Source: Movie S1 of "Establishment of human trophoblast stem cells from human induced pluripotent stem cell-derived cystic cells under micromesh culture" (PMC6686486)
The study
The authors culture human induced pluripotent stem cells (line ChiPSC22) on a suspended micromesh, without added BMP4, and examine what kinds of cells the resulting cystic structures contain and can give rise to.

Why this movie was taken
It documents a manual step of the method, in which an operator works on a single cyst in a mesh culture on day 46, using microscissors or a microscalpel (the text does not say which tool is used here). The mesh is nickel, coated with parylene and laminin (iMatrix-511), with triangular openings of 50 µm side and 5 µm strands. It spans a 4 mm hole in a silicon sheet and Kapton tape frame, held in medium above the dish bottom. The view is a single panel without fluorescent markers, probably through a stereomicroscope (not stated for this file). No scale bar or clock is visible in the supplied frames; frame interval and playback speed are not stated.

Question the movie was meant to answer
What happens to the cyst and the surrounding mesh culture while the operator handles them?

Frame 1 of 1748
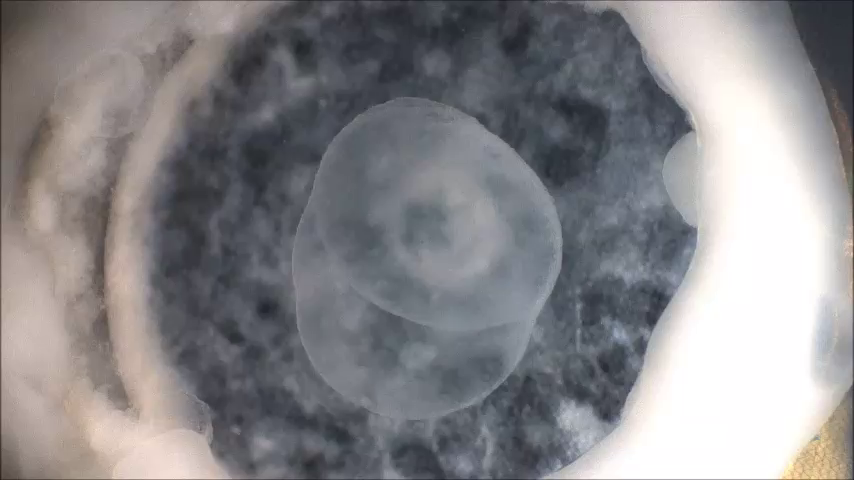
The human iPSC-derived culture has built a thin-walled cyst, probably a closed epithelial sheet around fluid, rising from cell-covered micromesh. In the mesh, cells grip only narrow laminin-coated strands and span the openings by holding on to one another, which favours cohesive sheets that can lift and close. In other epithelial cysts, tight junctions seal the wall while ion transport draws water into the lumen; the pressure stretches the wall taut, balanced by cell-cell adhesion and actomyosin tension. The same probably applies here.

At day 46 the cyst looks intact and inflated: its outline is smooth and convex, and the mottled layer beneath shows through the wall, as expected of a thin shell with a clear interior. A curved boundary crosses it, so it may have two lobes, or two cysts may overlap. The cloudy ring in the upper part could be thicker tissue or a region of attachment, but a lighting effect is possible. Smaller domes bulge at the rim, suggesting that cyst formation is not unique to this spot. If the opening is the 4 mm hole, the cyst is about 2 mm across.

No tool is in view yet. Handling will test how firmly the cyst is anchored, and whether its shape depends on a sealed, pressurised lumen. Cell identity cannot be read without markers.

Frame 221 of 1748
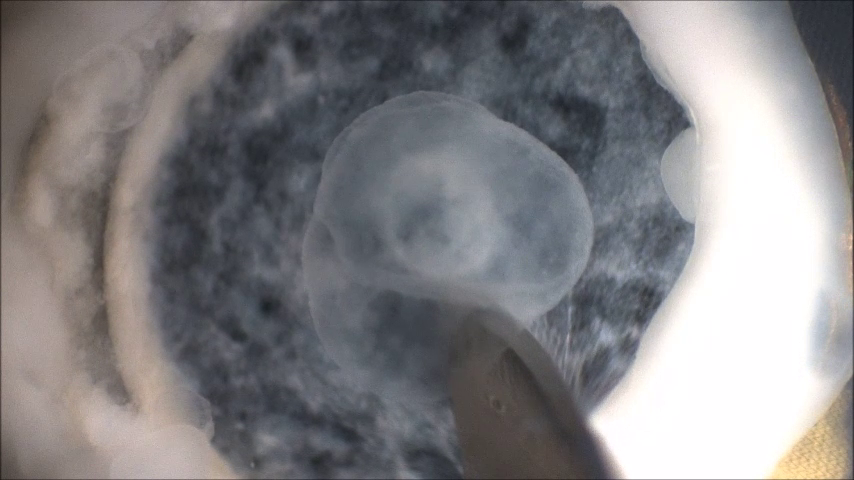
The cyst yields to the blade without collapsing, behaving like a soft, fluid-filled shell. As the tool is worked against and apparently partly under its lower side, the lower lobe is pressed in and its far margin blurs, while the upper lobe bulges sideways toward the rim and keeps a smooth, convex outline. Lumen fluid has probably been pushed away from the contact, with the wall stretching or unfolding to accommodate it. A leak too slow to deflate the cyst cannot be excluded.

The boundary between the lobes shifts and straightens as the tool advances, so it is probably a flexible fold or an overlap of walls rather than a rigid septum. The cloudy centre moves little compared with the flanks, which would fit attachment there, though this is unproven. Between cyst and rim, fine streaks become more distinct beside the tool, probably cell sheet or matrix pulled taut, suggesting that the surrounding tissue carries some of the load. No cut or detachment is visible yet.

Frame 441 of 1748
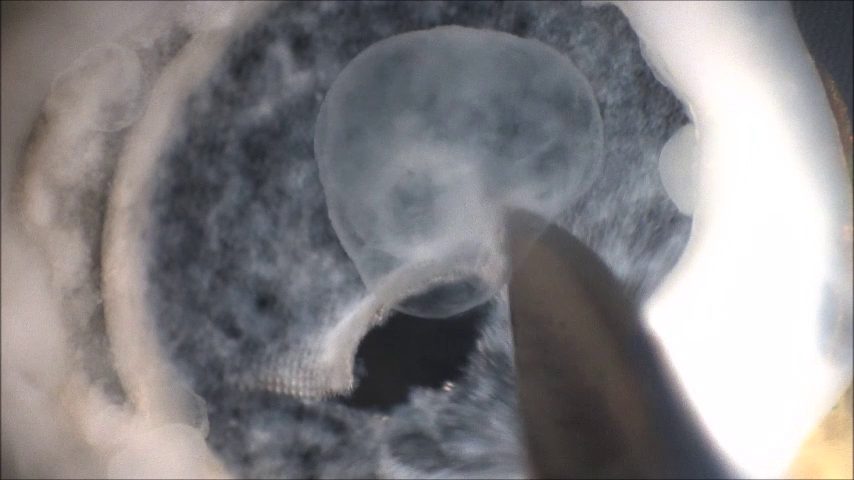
The cell-covered mesh gives way beside the cyst while the cyst wall holds. A dark gap opens in the sheet under its lower side and widens as the blade advances. Its upper edge folds into a pale band that shows the mesh's fine grid at one end, so the cut has gone through cells and support together. The cells and mesh probably behave as one composite, with adhesion to laminin and to neighbouring cells keeping the layer on the strands.

The cyst stays convex and close to its former size, so no major leak is evident. Where it overhangs the gap, the dark background shows through, supporting a thin wall around clear fluid. As the blade pushes, the outline shifts away from the cut while the cloudy ring moves much less, strengthening the case for attachment there. Streaks in the tissue between blade and rim suggest that the uncut sheet still carries load. The cyst is not yet free, and the gap reflects cutting and pulling rather than cell migration.

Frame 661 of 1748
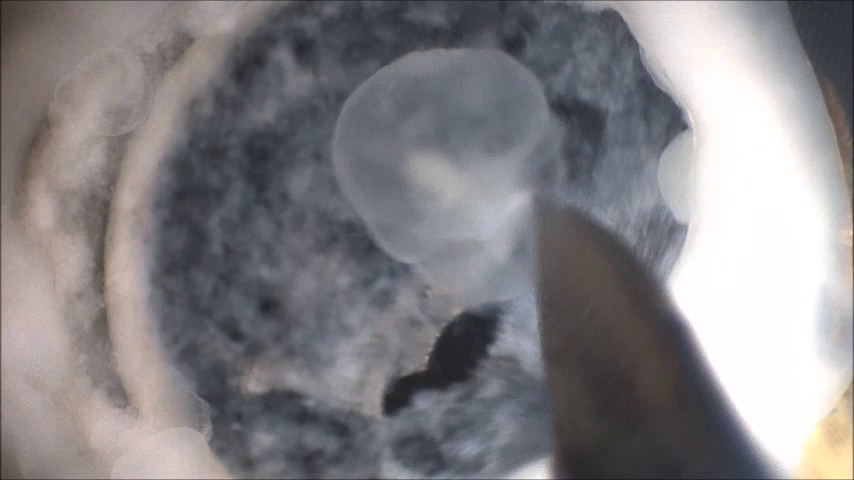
The cyst swings around its base as the blade makes repeated strokes, so it is still tethered. Its lobes shift toward the far side and overlap as two outlines, then return, while the cloudy region stays within a much smaller range. That strengthens the case for attachment there.

The cell-mesh sheet is failing on a second side: a pale-edged slit appears beside the cyst toward the bright rim, probably another cut or tear, although a fold is possible. Evenly spaced lines fan out next to the blade, so the earlier "cell sheet or matrix" streaks are probably at least partly mesh strands or wrinkles under load. The first gap narrows as its folded edge flattens, which reflects elastic recoil of the support rather than cells closing a wound.

The cyst now looks smaller and its lower lobe is faint. The upper lobe remains convex, so tilting or tucking could explain this, but partial leakage is now a real possibility.

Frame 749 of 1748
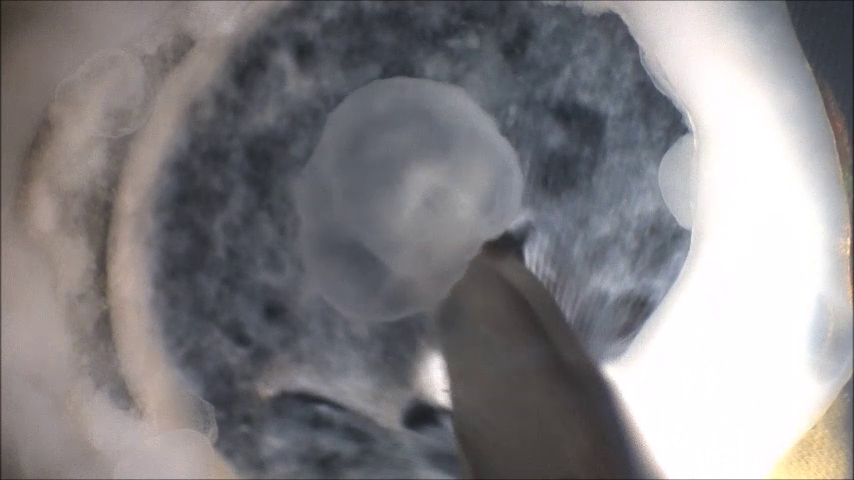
The cyst recovers its two-lobed, convex form between strokes, but not its starting size. When the blade backs off, the lower lobe reappears, so its faintness in the last note was probably tilting or tucking. Yet the unobstructed outline now covers only about 60% of its area in the first frame. A sac tipped on its side would look smaller, but partial fluid loss has become more likely; the full curve of the wall shows that the lumen is not empty.

The support continues to fail around the base. A narrow, ragged opening shows beside the cyst on its rim-facing side, and a dark gap is exposed at the blade tip there by the end, supporting a second cut through cells and mesh. The first gap widens and then shrinks from view as the blade moves and partly covers it, so its size still reflects load on the sheet, not healing.

The cloudy region resolves into pale tissue with darker pits or folds, from which streaks run into the strained sheet. This fits a thicker, puckered attachment, though folded cyst wall could look similar. The cyst is displaced but apparently still tethered, while the sheet on the far side barely deforms.

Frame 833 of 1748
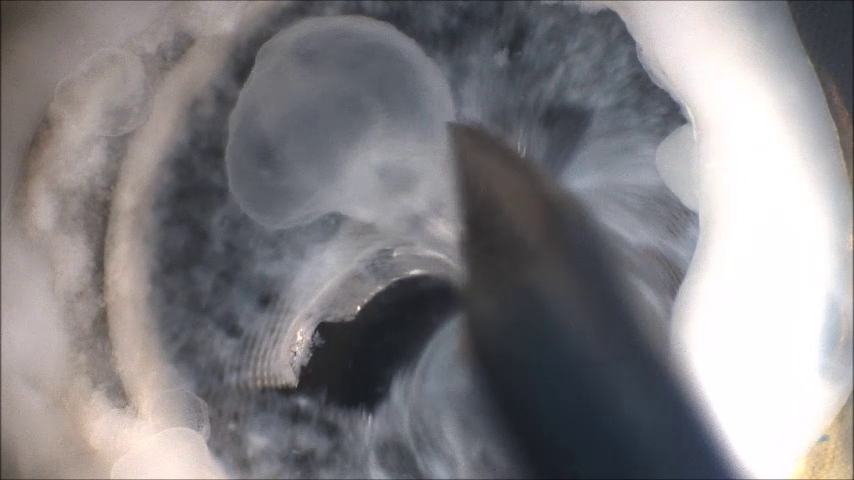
The cyst is coming away with a strip of its own support, not peeling off it. As the blade drives under the base, the cuts beside it open into a long dark gap, probably continuous beneath the blade. The cyst swings away from the gap early on, then moves little. Its pale, pitted base now travels with it and stays joined to the cut mesh edge, strong evidence that this is the attachment. Cell-cell and cell-laminin bonds there have apparently outlasted the mesh.

When the blade shifts clear, the cyst stays displaced, moving by no more than a few hundredths of a millimetre if the opening is 4 mm. The cut support is therefore not pulling it back at this point; a fold of bent nickel strands is probably holding the new position. Only at the end does the blade reach the cut edge again and draw its mesh lines into a curve. Glinting grid along that edge suggests cells are sparse or stripped there. Curved wrinkles in the rim-side sheet show it buckling under the blade.

Seen from this side, the cyst is kidney-shaped and narrows toward its base, so the earlier "lobes" are probably bulges of one sac around this attachment. Its outline is smooth and convex but only a little over half its starting area, so tilt, partial fluid loss or both are reducing it. The far side still looks tethered.

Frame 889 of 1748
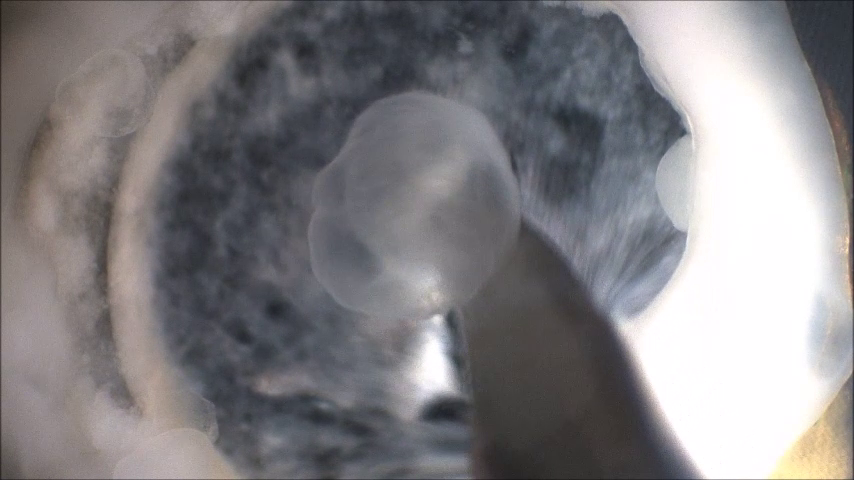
The folded support springs open and carries the cyst back toward the middle of the opening. The blade first snags the cut edge, and mesh lines curve toward it; then the fold gives way abruptly. The cyst travels about half a millimetre if the opening is 4 mm, roughly half of that within nine frames, while the long gap below its base collapses to a narrow slit. The cyst had stayed put when the blade was clear, so the blade's pull on the edge probably released the fold, with recoil of the uncut sheet and mesh completing the return.

A second gap then opens alongside the blade, roughly at right angles to the first and reaching the cyst's base. The pale tissue between the two now looks like a flap with two free edges, still joined to the sheet on the far side. Streaks fanning from the blade to the rim suggest that the sheet there is under tension.

The cyst tips over the blade end, showing smaller bulges on its far side. Its outline stays convex and changes little in size from the last note, so there is no new evidence of leakage.

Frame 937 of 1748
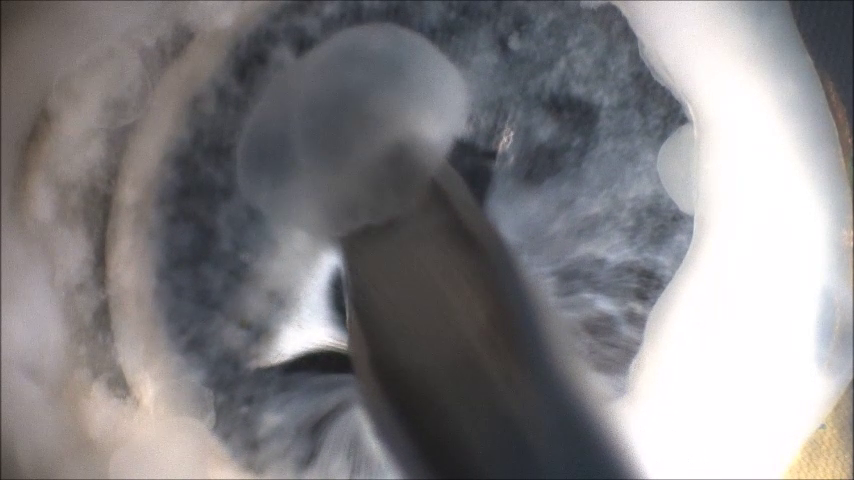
The cyst's attachment is being isolated: its cut support now yields on two sides while the sheet beyond it still holds. As the blade drives forward, the two cuts merge into one triangular gap and the pale tissue between them folds back as a flap, its tilted edge shining like exposed mesh. A dark gap also opens past the blade tip, on the cyst's rim-facing side, with glinting mesh at its margin. The cuts therefore probably run around much of the base, though the blade hides whether they connect.

The cyst rides away with the flap, quickly at first and then in smaller shifts, so cell-cell and cell-laminin bonds at the base are probably still holding. The first gap later narrows as the flap and blade shift, again not healing. Rim-side tissue goes from taut streaks to wavy folds, suggesting that tension there has slackened or become compression.

Both bulges remain smooth and convex, so the sac has not collapsed. Its outline is only about half the starting area, however, and tilt cannot be told apart from partial fluid loss.

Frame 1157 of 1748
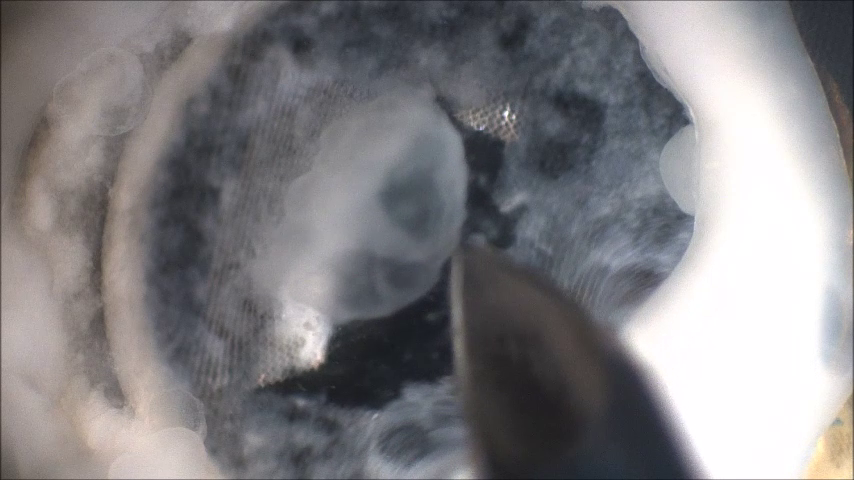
The support under the cyst is now open on three sides, rim-facing, lower and upper, leaving the far side as the likely remaining hinge. The blade sweeps the cyst and its flap right over onto the far side, uncovering one large hole. Its ragged, shredded margin runs from the rim-facing side past a corner of bare mesh and along the upper side almost to the frame, so the cuts do connect. The cyst swings back over the hole as the blade goes on to work the far side, again suggesting a tether.

There the blade bends the sheet toward the frame, and a narrow slit briefly separates cyst from pale tissue. This could be cutting or just a fold opening, since the two overlap again at the end. Regular mesh lines beside the cyst suggest that strands remain there, perhaps under strain.

The cyst now shows a scalloped pale flank and clear pockets divided by pale bands, probably folds or small chambers, making my "one sac" reading less secure. Its outline shrinks to about half its starting area or less. Turning, or part of it lying out of focus beyond the mesh, could contribute, but a puckered wall with a smaller outline fits partial loss of lumen fluid. There is no wholesale collapse.

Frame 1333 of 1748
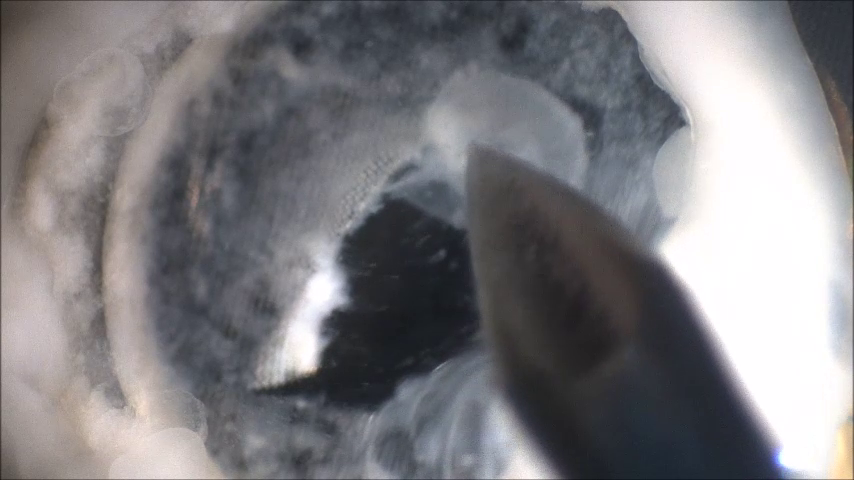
The cyst's last broad hinge, on the far side, is now giving way. When the blade is briefly withdrawn, the cyst rests over the hole against the far sheet and does not drift, as expected while that hinge holds. The blade then works under that flank: a small gap opens between cyst and sheet, briefly closes down as the blade returns, then lengthens along a bright mesh edge that stays with the far sheet. This settles the earlier ambiguity in favour of a real cut or tear, not just a fold.

With that restraint weakened, the cyst is swept away from the far sheet and ends up lying over the tissue beyond the hole. A thin, translucent bridge still seems to join its base to the upper end of the cut edge, probably stretched tissue or a fold of wall, so complete release is not shown. Streaks converging on the blade suggest that the rim-side sheet is being dragged or buckled.

With the blade out of the way, the outline covers less than half its starting area, so partial fluid loss is now likely, though the cyst has turned and its depth is unseen. The exposed wall is still rounded, which argues against collapse.

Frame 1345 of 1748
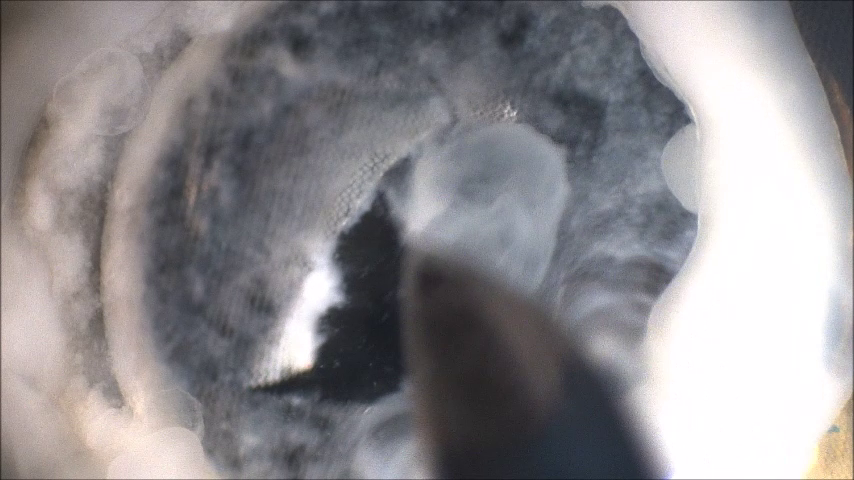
The cyst slips back toward the hole once the blade eases off, so something still couples it to its surroundings. Little moves at first; then the blade withdraws quickly, and the cyst stays put briefly before following. That lag fits recoil of a remaining tether or of the sheet beneath it, though drag by the blade or moving medium could do the same. Pale tissue still lies between its base and the upper cut edge, so release remains unproven.

The rim-side sheet goes from straight, taut streaks to broad curved wrinkles, probably because tension along the blade has dropped and the flexible cell-mesh layer buckles. Glinting open mesh is uncovered just beyond the cyst, suggesting that cells are sparse or stripped there, or that the cut reaches that far.

More of the cyst is now exposed: a full, rounded sac with internal folds, which argues against collapse. It looks milkier, perhaps from overlapping or slackened wall, so partial fluid loss remains possible.

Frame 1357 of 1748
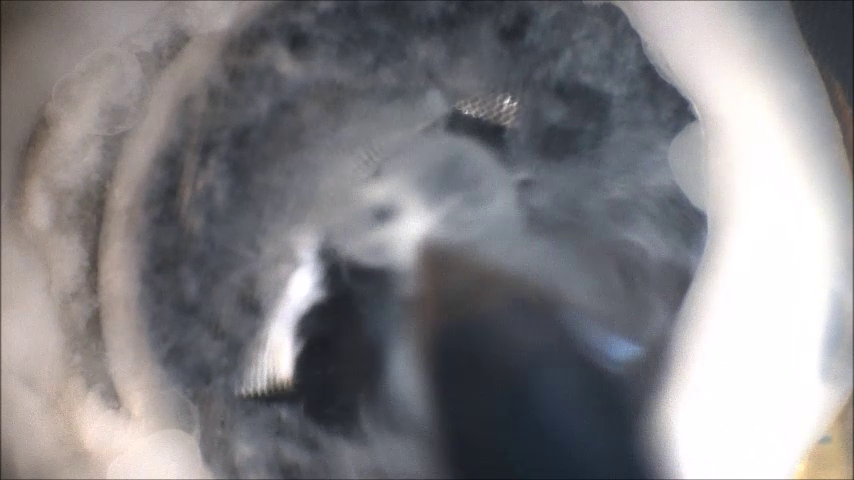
The cyst is now losing its upper hold. A dark gap first opens between its upper margin and the open mesh, appearing to run along the far cut edge toward the main hole. This makes the tissue bridge I placed there doubtful: it has probably parted, or was only overlapping wall. The glinting mesh stays with the outer sheet, so it borders the cut.

As the blade moves on, the cyst turns and slides over the hole toward the far sheet, slowly and then quickly. Its pale, pitted base comes into view and travels with it, so cell-cell and cell-matrix bonds there are still holding the sac to its patch of support. A hazy band along the blade could be a last tether on the rim side or just tissue being dragged, so complete release is still not shown.

The cyst ends up looking flatter and more translucent, but tilt and motion blur prevent a judgement on leakage; its upper margin remains rounded.

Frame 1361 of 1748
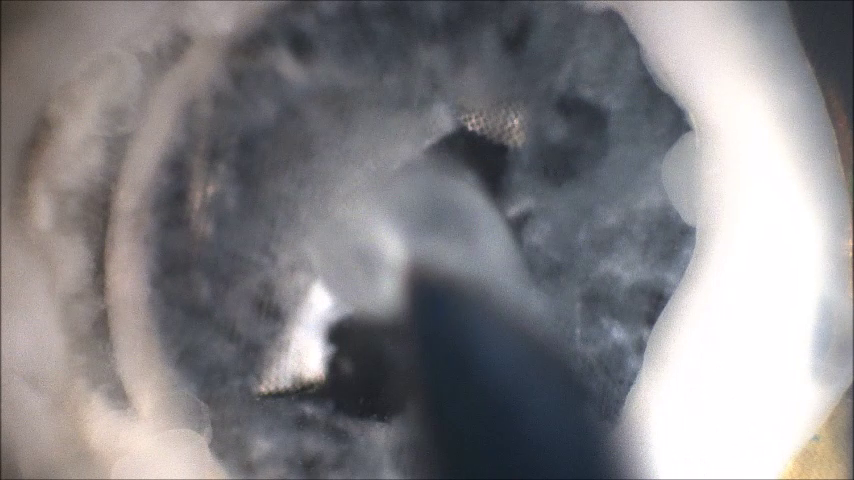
The cyst and its basal patch slide further into the hole, and the upper cut edge does not visibly pull them back. The dark gap above them widens into a clear wedge beside the open mesh, which weakens the case for a bridge there. The soft, pitted base moves with the sac toward the far cut edge, so their adhesion persists. Most of the displacement comes early, then the cyst nearly stops, as expected if it is following the blade through viscous medium.

The surrounding support slackens at the same time. Rim-side streaks give way to the ordinary mottled cell layer, and the strip of bare mesh on the far edge looks shorter and broader, probably from elastic recoil, although the cyst may cover its upper end. The hazy band along the blade disappears, so it was probably dragged tissue or motion blur. Pale tissue still follows the blade toward the rim; this could be cyst wall or a last tether.

The exposed shoulder is smooth and rounded, arguing against collapse; slow leakage cannot be judged.

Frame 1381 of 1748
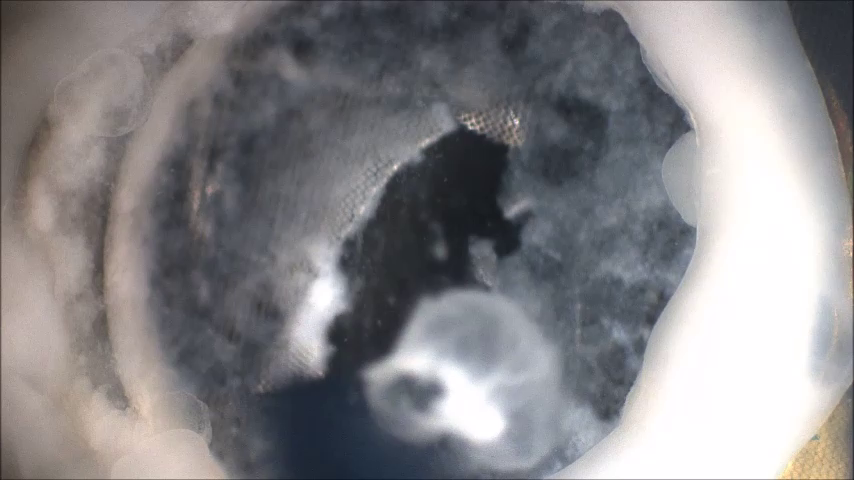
The cyst has now probably come free of the sheet. It moves quickly down the hole with the blade at first, then drifts slowly and nearly stops over the hole's lower end and the adjoining rim-side tissue. When the blade shifts toward the far side, uncovering the base, the cyst neither follows it nor springs back, so no strong tether is evident. It is blurred while the sheet is sharp, so it probably hangs above the mesh, perhaps lifted there by the blade. The upper and far cut edges are clear of tissue, so the bridge I proposed there is gone or was only overlapping wall. A small tag near the cyst stays put as the sac drifts, so it belongs to the outer sheet. The underside remains partly hidden.

The sac keeps a bright basal patch with a dark pit or opening, probably attached tissue with some mesh, so their adhesion has outlasted the surrounding support. The open hole keeps its shape, as expected if strands brace the cut edges.

The sac is rounded with pale internal folds, so it has not collapsed. Its outline is well under half the starting area, which a change of view alone would hardly explain; partial fluid loss is likely.

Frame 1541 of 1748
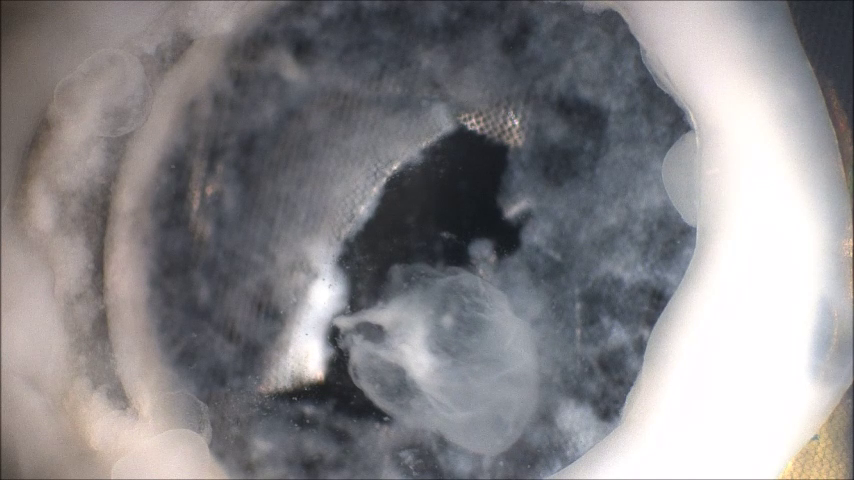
The cyst is moving freely in the medium, which strongly supports complete release. With the blade gone, it hangs blurred over the lower end of the hole and the tissue beside it while the sheet stays sharp. Its wall then comes into focus with little change in the sheet, so the cyst is probably sinking from above toward the mesh. After a slight rimward drift it reverses and turns slowly, until its narrow, pitted base points toward the far cut edge. Slow currents and the weight of the basal patch, perhaps with mesh attached, could explain this. A fine hidden tether remains possible.

Sharper focus reveals a filmy wall with fine wrinkles and clear pockets beside the base. The sac still has a rounded shape without any pull from the sheet, so some fluid or internal folds must support it. But its outline is only about 40% of the starting area and its wall is creased, no longer taut as in the first frame. Partial deflation is the best explanation; an intact sac could look this small only if it had been strongly flattened at the start. Whether the pit is open is unclear.

The hole barely changes, as expected if the remaining mesh holds its edges.

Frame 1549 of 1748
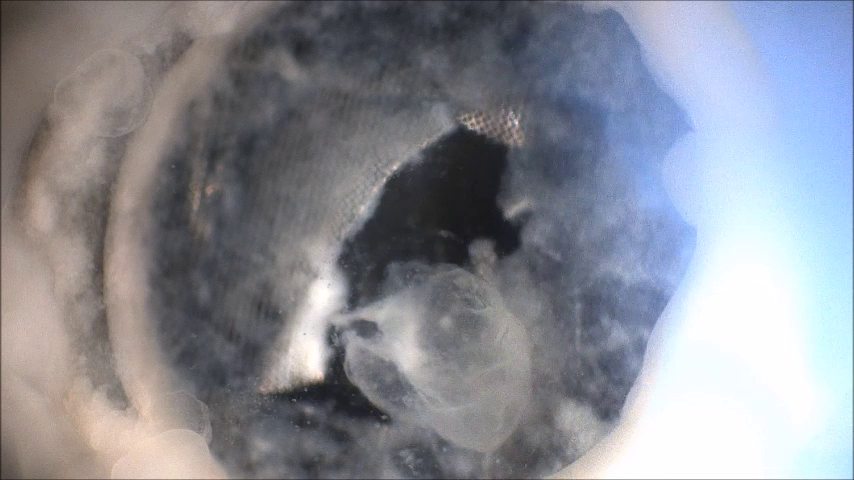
The freed cyst keeps drifting, with no sign of being pulled back. It creeps slightly toward the far sheet while the cut edges and the small tag beside it stay put. Its rounded rim-facing wall moves a little more than its pitted base, so the sac is probably still turning slowly around its heavier end. Residual currents or sinking could account for this; nothing touches it in these frames.

Fine creases on its upper shoulder become crisper as that part of the wall turns or settles into focus. They support my earlier view that the wall is thin and not fully taut, but the outline stays full, so there is no new evidence of leakage.

The haze that sweeps over the rim-side tissue is probably an out-of-focus object, perhaps the operator's gloved hand, so the fading of the sheet and the small rim dome is not a tissue response. The hole is unchanged.

